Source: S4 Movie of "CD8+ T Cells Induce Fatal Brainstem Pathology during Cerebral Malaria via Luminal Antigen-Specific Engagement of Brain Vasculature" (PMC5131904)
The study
The authors infect mice with Plasmodium berghei ANKA (PbA), a model of human cerebral malaria, and use intravital two-photon microscopy through a thinned skull window, with other methods, to examine how innate and adaptive immune cells behave in the brain and what they contribute to disease.

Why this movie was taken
It is part of the description of innate immune cells and parasites in the living brain at day 6 after infection. Single panel, 3D reconstruction over time. Labels in the frame: parasites red (PbA; the text describes an mCherry- and OVA-expressing strain), CTLs (CD8+ T cells) green, PVMs (perivascular macrophages) yellow, blood vessels blue (intravenous Evans blue). The text says these macrophages were seen in CX3CR1-gfp/+ mice; the T cell label is not stated for this movie. Colours are display colours. Imaging covered the meninges and superficial neocortex. The printed clock (hrs:min) runs from 00:00 to 00:19; scale bar 20 µm. Title text overlays the opening frame.

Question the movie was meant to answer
Where are parasites relative to the vessels and perivascular macrophages, and how do these macrophages behave over time?

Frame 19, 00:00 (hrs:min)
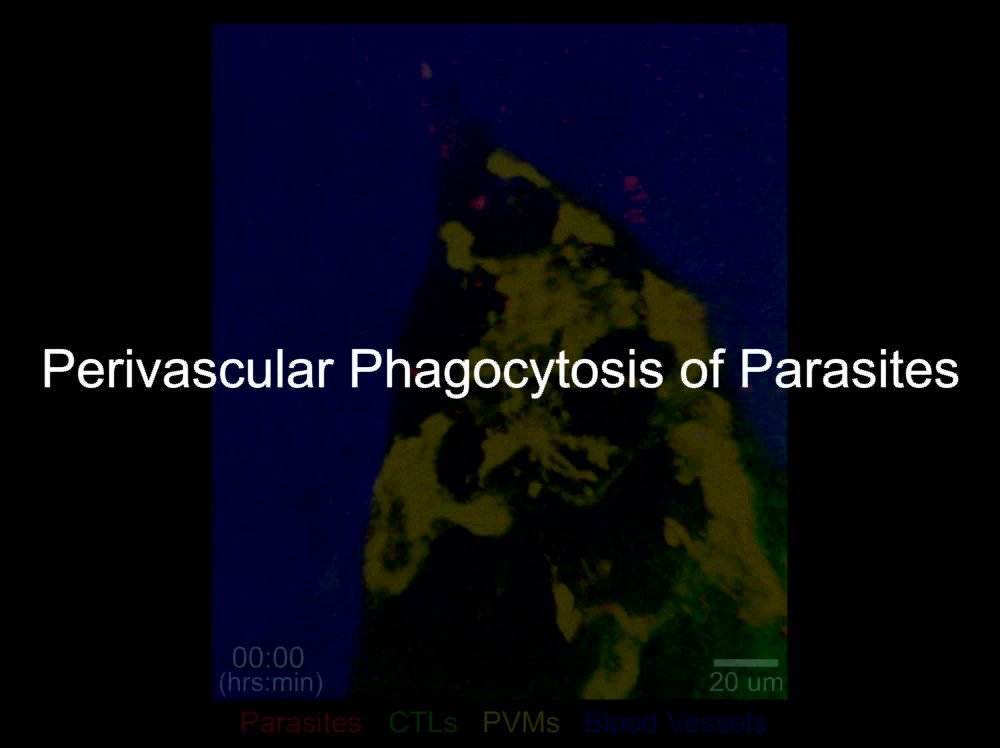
Two large vessels of the brain surface, probably meningeal venules, converge around a wedge of tissue where perivascular macrophages live. These resident phagocytes normally sit against the outer vessel wall, sampling and clearing material that reaches the perivascular space. PbA grows inside red blood cells, so most parasite should be carried in the blood or held at the endothelium. Parasite material reaches a macrophage outside only if it crosses the wall or the macrophage reaches in. The movie tests where parasite lies relative to this boundary and how the macrophages act over 19 minutes on day 6.

At the start, Evans blue, which binds plasma albumin, fills both lumens and leaves the wedge dark, so no gross leak is evident, though the title fade dims weak signal. The macrophages are large, some lining the vessel margins as elongated bodies, others spread between them with blunt arms and branched processes. Parasite signal appears as small clusters over the vessels and as a few spots in the wedge, some touching macrophages. Those spots could be engulfed remnants, material stuck to the surface, or infected cells in unresolved capillaries; one frame cannot show phagocytosis, despite the title. No discrete CTL is clear, only diffuse signal at one edge of the tissue.

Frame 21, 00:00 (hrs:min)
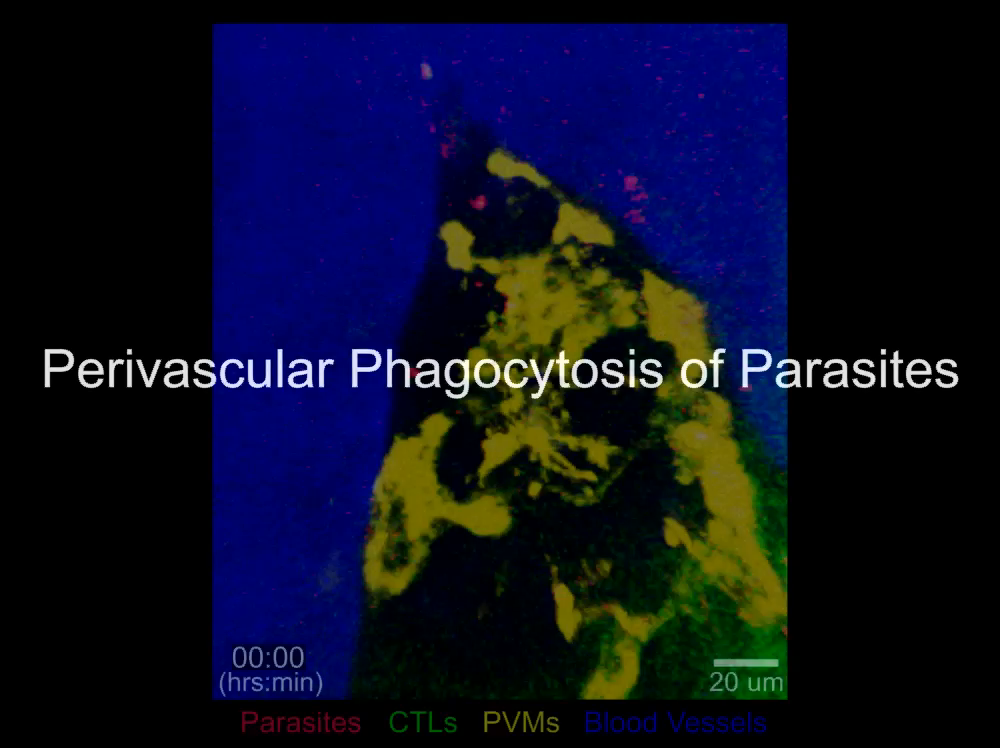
The tissue has not moved on: the clock still reads 00:00, and the macrophages, vessels and larger parasite spots keep the same shapes and places. The image has only brightened as the title fades, so the apparent gain in signal is not biological, but it makes the starting state easier to read.

Evans blue still stops at the vessel margins and most of the wedge stays dark, which strengthens the earlier reading that there is no gross plasma leak here, though a small leak could be missed. Fine parasite specks now show across both lumens, probably infected red cells caught briefly in flow, with detector noise a possible contributor. The larger clusters, roughly the size of one or a few red cells, lie over or beside the vessels; whether they are adherent depends on whether they persist. At least one spot near the wedge tip sits apart from any obvious macrophage, so not all parasite signal there is engulfed. The CTL-channel signal remains a haze without cell outlines.

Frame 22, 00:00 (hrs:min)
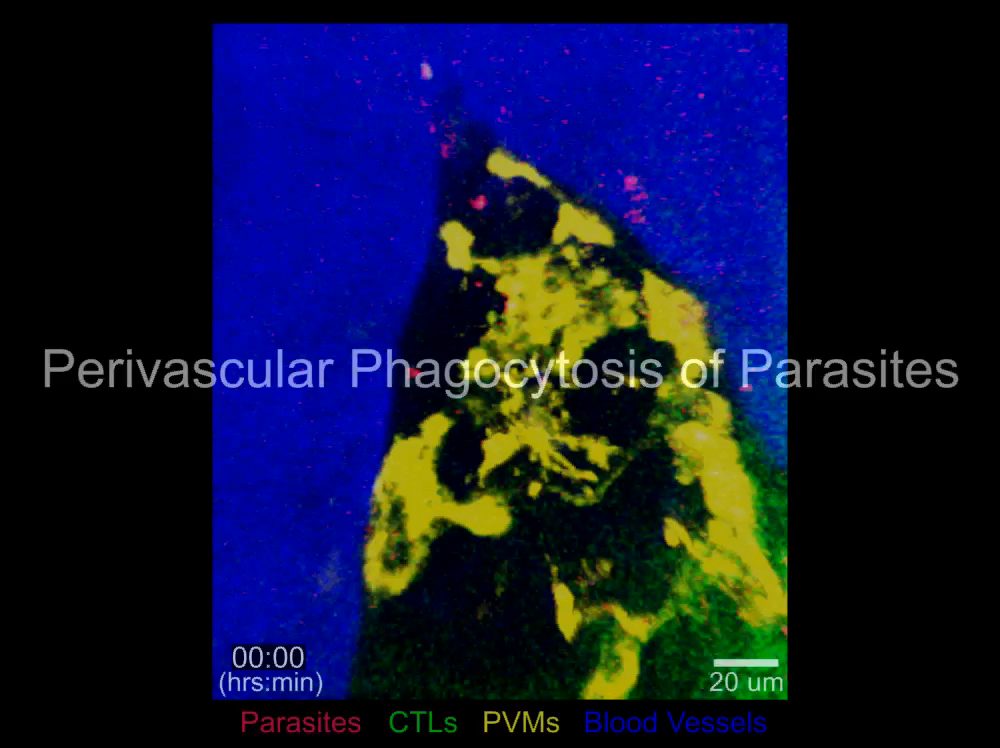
The tissue is still at its starting moment: the clock reads 00:00, and macrophages, vessel edges and even the finest parasite specks keep their positions while the title fades. Because this is the same time point, the specks staying put does not show that infected red cells are adhering; flowing cells and detector noise would look just as fixed here.

The clearer view does sharpen one ambiguity. A compact object in the lumen just beyond the wedge tip gives signal in several channels at once, unlike the purely parasite-positive clusters nearby. It could be a circulating leukocyte carrying parasite material, or autofluorescent debris such as pigment-laden material; whether it stays or is swept away will help separate a held cell from a passing one. Parasite spots touching the central macrophages still cannot be called engulfed until they are seen to move with, or be enclosed by, those cells.

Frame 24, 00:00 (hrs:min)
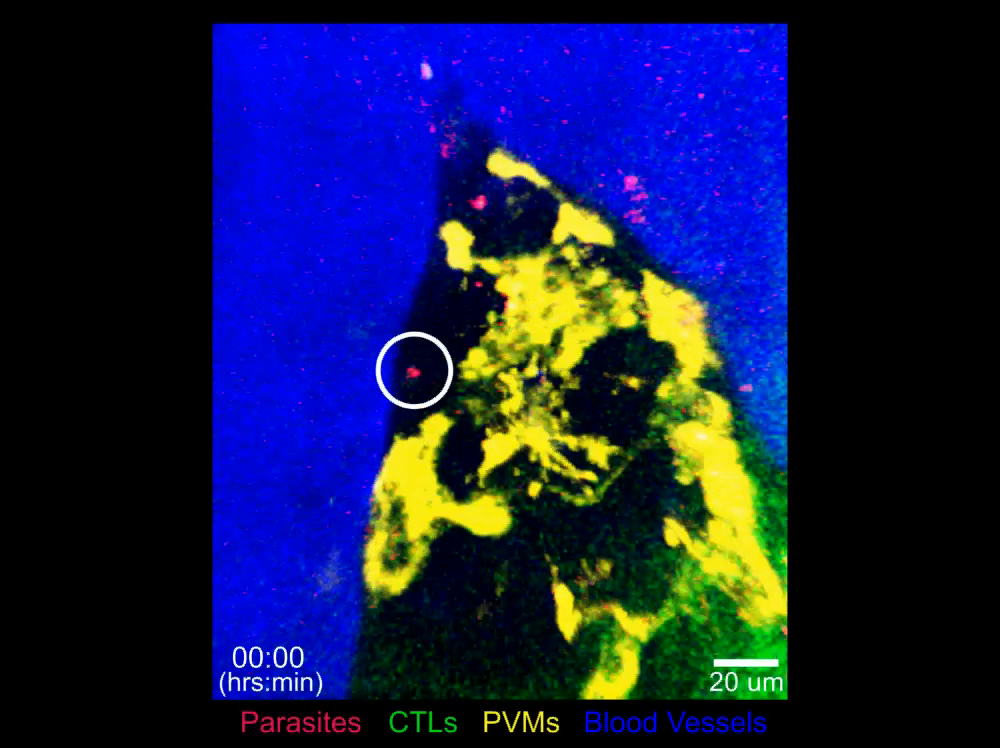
The tissue is still at time zero, with macrophages and vessel margins unchanged. With the title gone, the circled parasite spot is clear. It lies in the dark strip just outside one large vessel, only a few micrometres from the plasma edge, and the nearest visible macrophage bodies are roughly 10–15 µm away. This parasite material therefore appears to be perivascular and not yet taken up, a second example besides the spot near the wedge tip.

At about 3–4 µm, the spot is smaller than a whole mouse red cell, so it is probably a parasite within an infected cell, or a remnant of one. It could have crossed a damaged wall, but it could also sit in an unfilled capillary, at a different depth from the vessel edge, or inside a cell without the macrophage label. The circle marks the authors' interest, not an event: uptake would require a macrophage to extend to the spot and enclose it, or carry it away.

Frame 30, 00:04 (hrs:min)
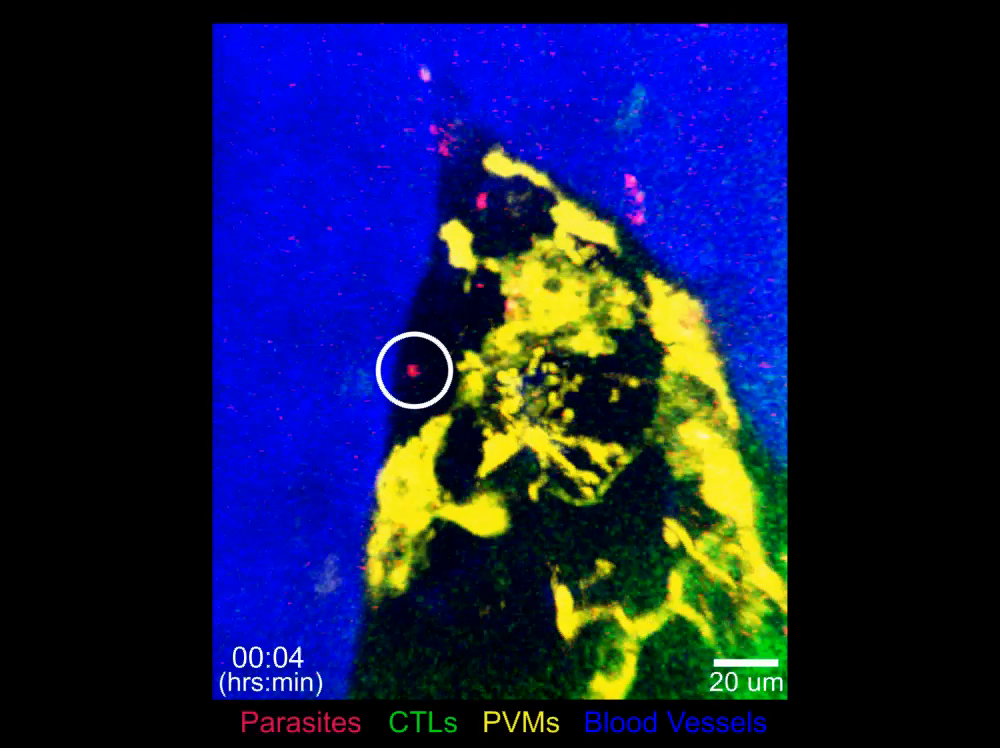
The macrophages stay anchored but remodel their edges, and none has reached the circled parasite. Their bodies keep their territories while surfaces and processes reshape, most clearly near the wedge's base, where an arm now forks. The tip of the cell below the parasite also advances about 2 µm toward it at 00:01 and falls back by 00:02. This fits surveillance by resident cells rather than migration, though slight focus drift could contribute. The circled spot has not moved in four minutes, so it is not freely circulating.

The vessel-associated clusters and the multi-signal object past the wedge tip also hold position while fine specks keep changing. They are therefore retained, probably adherent or taken up by cells at the wall.

A separate cell with CTL-channel signal enters over the vessel by about 00:01 and travels roughly 40 µm toward the wedge by 00:04, appearing dimmer and elongated. At about 10–20 µm/min it is far slower than blood, so it is probably crawling on the endothelium. Patrolling monocytes crawl at similar speeds in small vessels (about 12 µm/min; PMC5742122), so speed alone does not identify it. It carries almost none of the macrophage-channel signal that a CX3CR1-GFP monocyte should share, which favours a CTL unless the macrophages were given their own display channel by hand.

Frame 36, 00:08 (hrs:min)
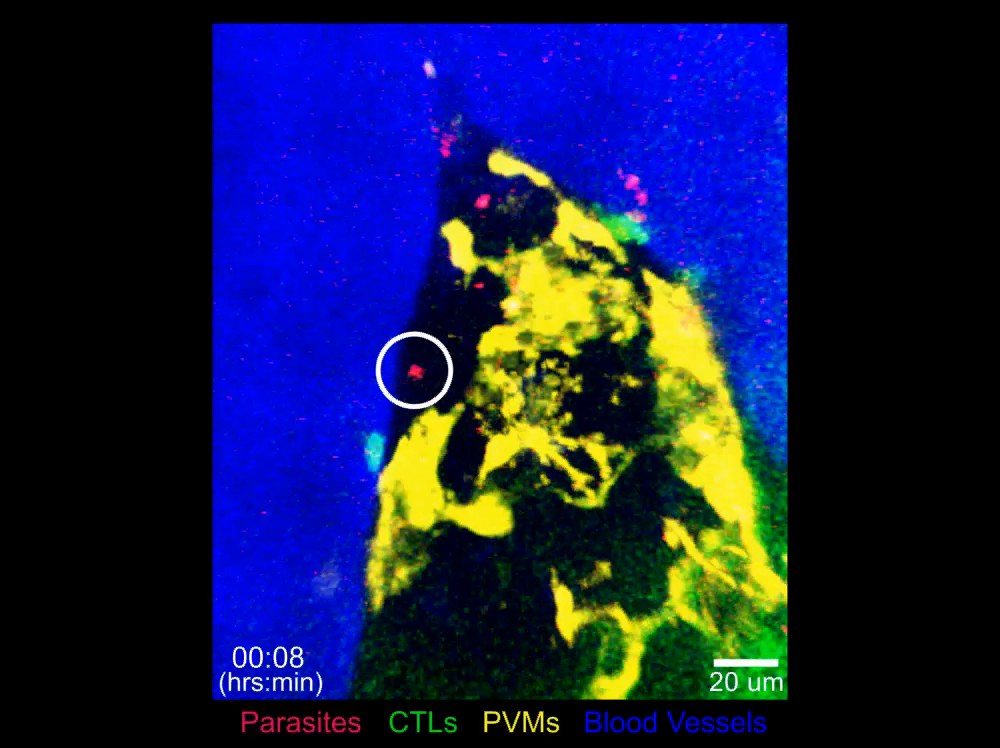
Cells with CTL-channel signal crawl along the vessel margins, and one pauses beside parasite. It brightens near the wedge tip at 00:05, follows the vessel edge at roughly 15–20 µm/min, then slows and is almost stationary from 00:07 to 00:08, next to the retained parasite cluster and a macrophage lining the wall. Its path along the vessel edge supports intravascular crawling. The pause could reflect antigen recognition or simply stronger adhesion, and one minute cannot separate these. A second such cell appears at the opposite vessel's margin, a third near the first. These cells also carry little macrophage-channel signal, which again favours CTLs over CX3CR1-GFP monocytes without settling it.

The macrophages keep their places while their edges and rounded processes reshape. At 00:07 the one below the circled parasite extends blunt projections to within about 6–8 µm of it, roughly halving the gap, but by 00:08 these have mostly withdrawn, so this looks like probing. The parasite stays put and outside any visible macrophage, with no uptake yet.

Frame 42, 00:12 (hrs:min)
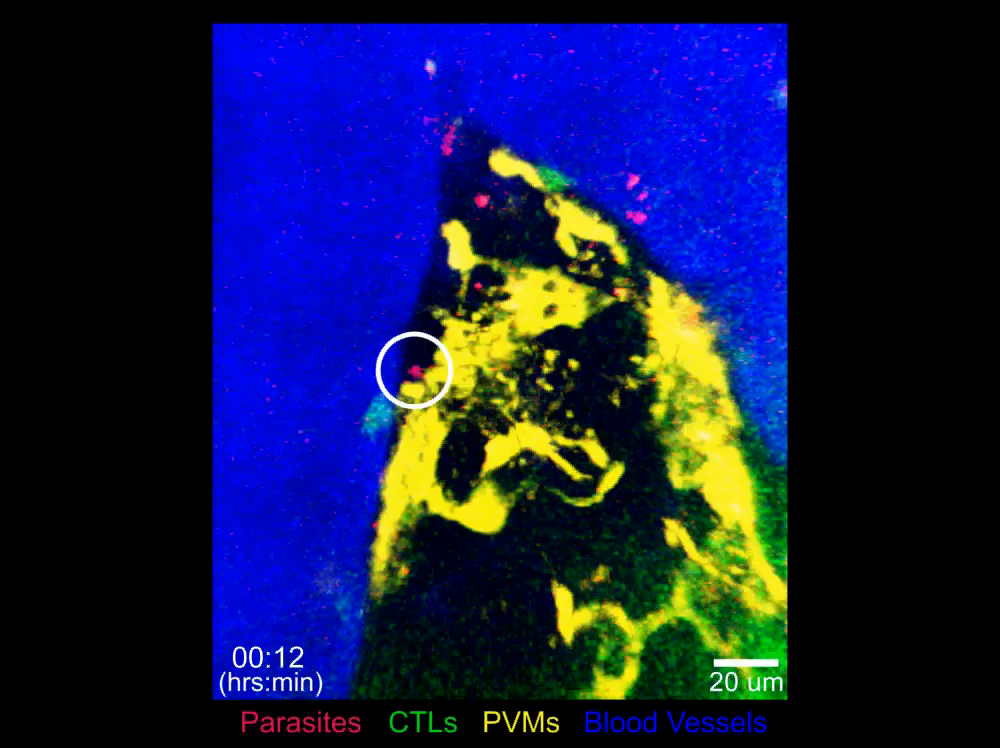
Two macrophages now converge on the circled parasite. From 00:10 the central cell pushes a lobed front about 12–15 µm across the dark gap while its far side thins, and the cell below extends along the vessel wall. By 00:12 both lie within a few micrometres of the spot, perhaps touching it. The parasite and base processes hold position, so simple drift is unlikely. Actin-driven protrusion toward a local cue, such as parasite products or damage signals, would explain this, though no cue is visible. The earlier withdrawal was therefore not the end of the response. The parasite is still not enclosed, so this is approach, not proven uptake. Round dark spaces in the central cell could be vacuoles or gaps.

The paused CTL-channel cell leaves the parasite cluster after about two minutes and crawls back toward the wedge tip, which argues against long-lasting arrest. Another, at the opposite vessel, moves closer to the circled site, perhaps by chance.

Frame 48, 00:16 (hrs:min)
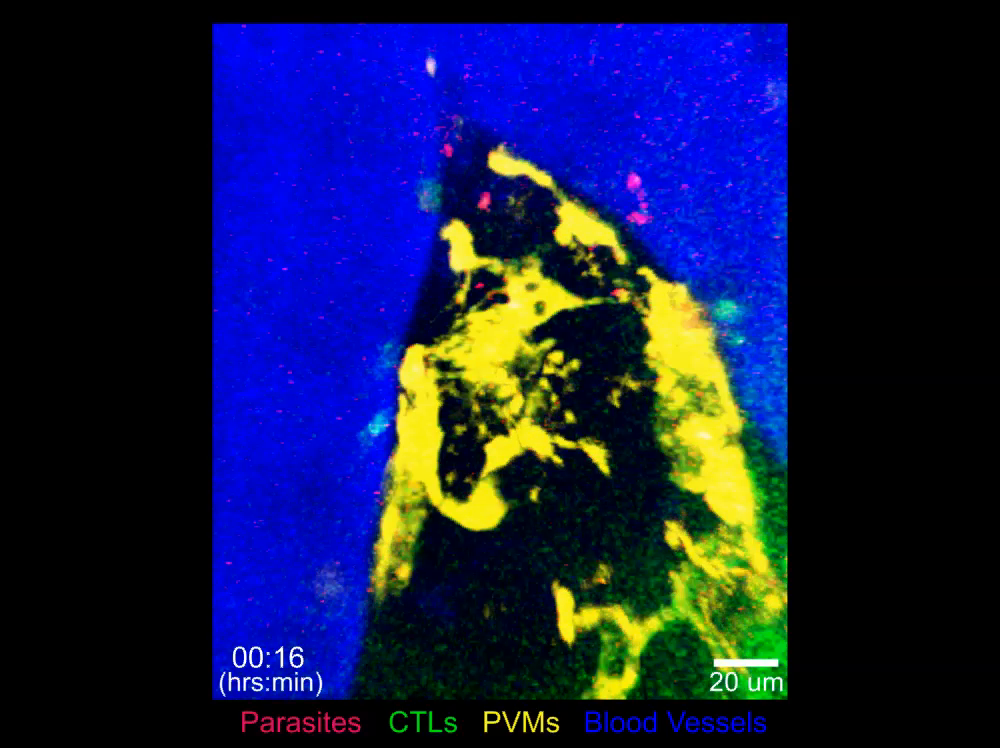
The macrophages close over the circled parasite, and this is now probable phagocytosis rather than approach. At 00:13 their merged front cups the spot from the tissue side, and by 00:14 a rounded macrophage head covers it and stays there through 00:16. The distinct parasite signal disappears, but a parasite-sized spot of mixed signal persists inside the head within about 1 µm of the same place. This fits parasite masked by bright macrophage signal rather than digested, as expected if the mCherry resists acid quenching (PMC3931630). Similar spots have been present in other macrophages from the start, so they are not specific: they could be earlier uptake, plasma dye or very strong macrophage signal. Covering without internalisation also remains possible. Which cell took the parasite is unclear: at 00:14 a dark cleft largely separates the head from the cell lining the wall, whereas by 00:16 the two are broadly continuous and only a thin bridge, about 2 µm wide, links the head to the central cell.

Near the wedge's base, a looped process opens and shortens to a small remnant, so macrophages withdraw processes in one place while extending in another; some of it may have left the imaged depth. Parasite spots near the tip remain uncovered, so uptake is selective or local. A CTL-channel cell lingers at the vessel margin roughly 15–20 µm from the uptake site, but no contact with the parasite is visible.

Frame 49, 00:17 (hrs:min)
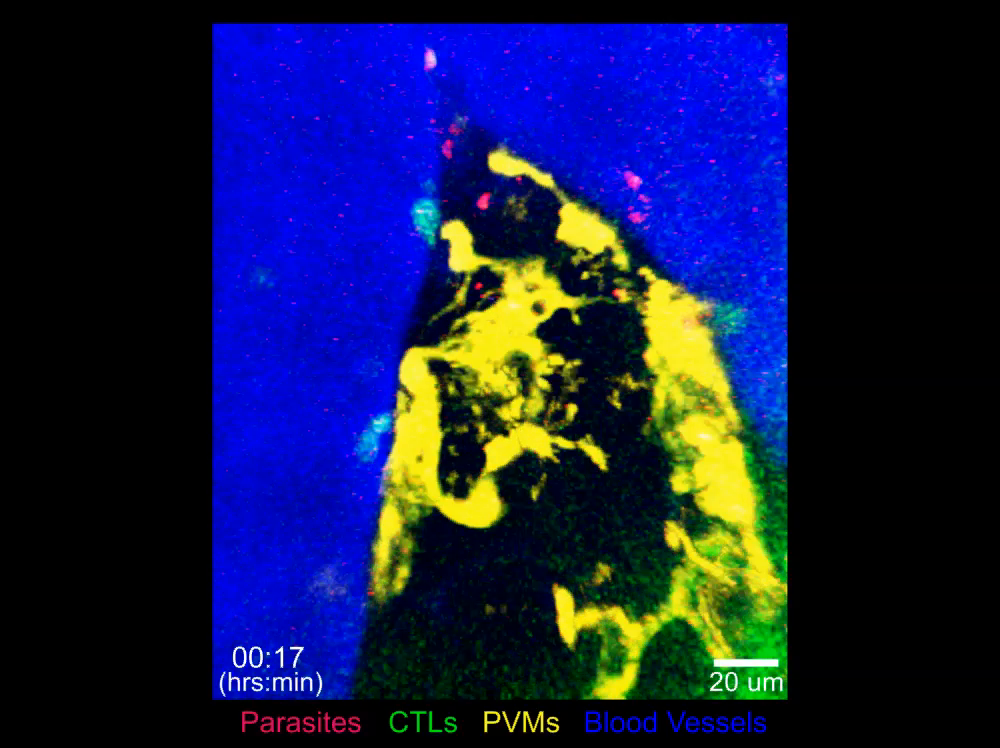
The macrophages hold the captured site: the rounded head still covers the place where the circled parasite lay, and no separate parasite signal has emerged about three minutes after it was covered. That persistence makes a passing overlap less likely and fits a sealed phagosome, though parasite held beneath the cell would look the same. The spot of mixed signal inside the head is fainter and more diffuse than a minute ago; one time point cannot tell movement within the cell or a small depth change from loss of parasite fluorescence. The bridge from the head to the central macrophage widens from about 2 to 3 µm, which could be contact or overlap in depth, so which cell holds the parasite remains uncertain. One of the central cell's two round dark spaces has nearly filled in while the other persists, which could be a closing gap or vacuole, or a slight change in depth.

Parasite spots near the tip, and one in a gap between central-cell processes, remain uncovered, so visible capture is still confined to one site. The CTL-channel cells stay at the vessel margins: one near the tip brightens and shifts about 7 µm along the wall, and the one below the uptake site elongates, consistent with slow crawling rather than engagement with the captured parasite.

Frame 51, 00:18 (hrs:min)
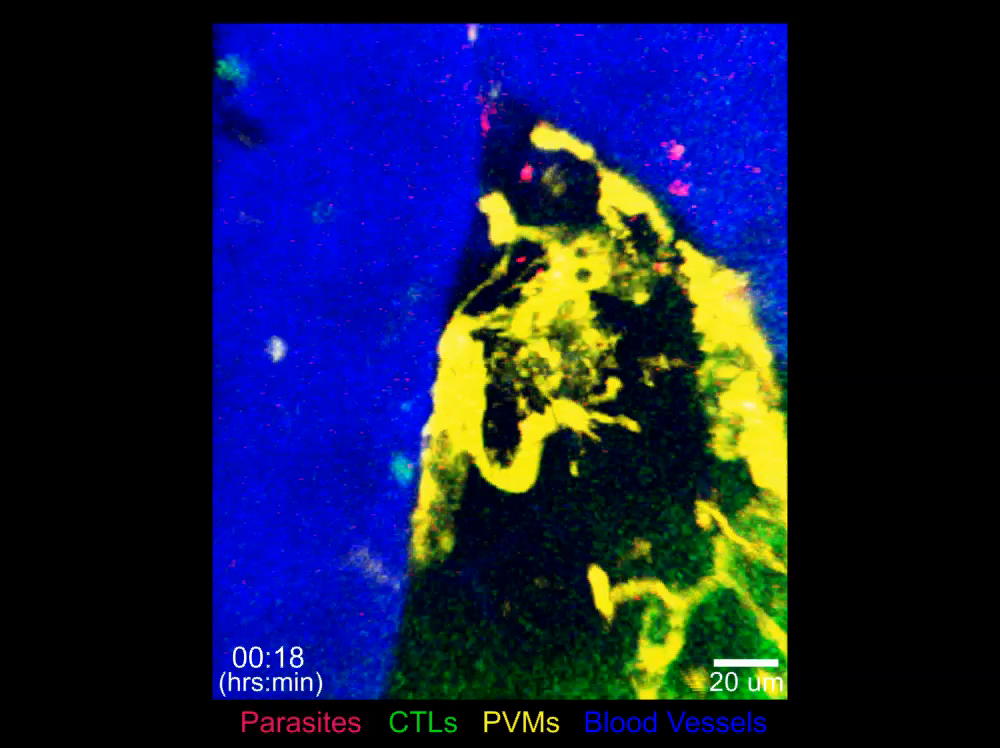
The vessels, macrophages and retained parasites all shift together by about 15 µm, so the tissue or animal moved. The stronger CTL-channel haze at the wedge's base suggests that the imaged depth changed too, so small shape changes here are weak evidence.

Measured against the tissue, the uptake site is stable: the rounded macrophage head still covers it and no separate parasite signal emerges. The spot of mixed signal inside the head is sharp again and has travelled with the cell to within about 2 µm of its expected place, which supports material held by the macrophage. Its fading a minute ago was therefore not evidence of digestion. The head now merges with a broader lining cell. Vessel-side parasite clusters and the multi-signal object past the tip also move with the wall, supporting retention; spots in the tip and process gap remain uncovered. A second multi-signal object appears in the lumen, either newly arrived or brought into view by the depth change. The lining cell's hooked arm now looks continuous with the central cell's lower process, through contact or overlap in depth. The round space that had nearly filled is visible again, so its fading was not evidence of closure.

The CTL-channel cell near the tip is no longer seen at its site. The one below the uptake site, if the same cell, crawled roughly 20 µm along the wall away from the tip, arguing against stable arrest there.

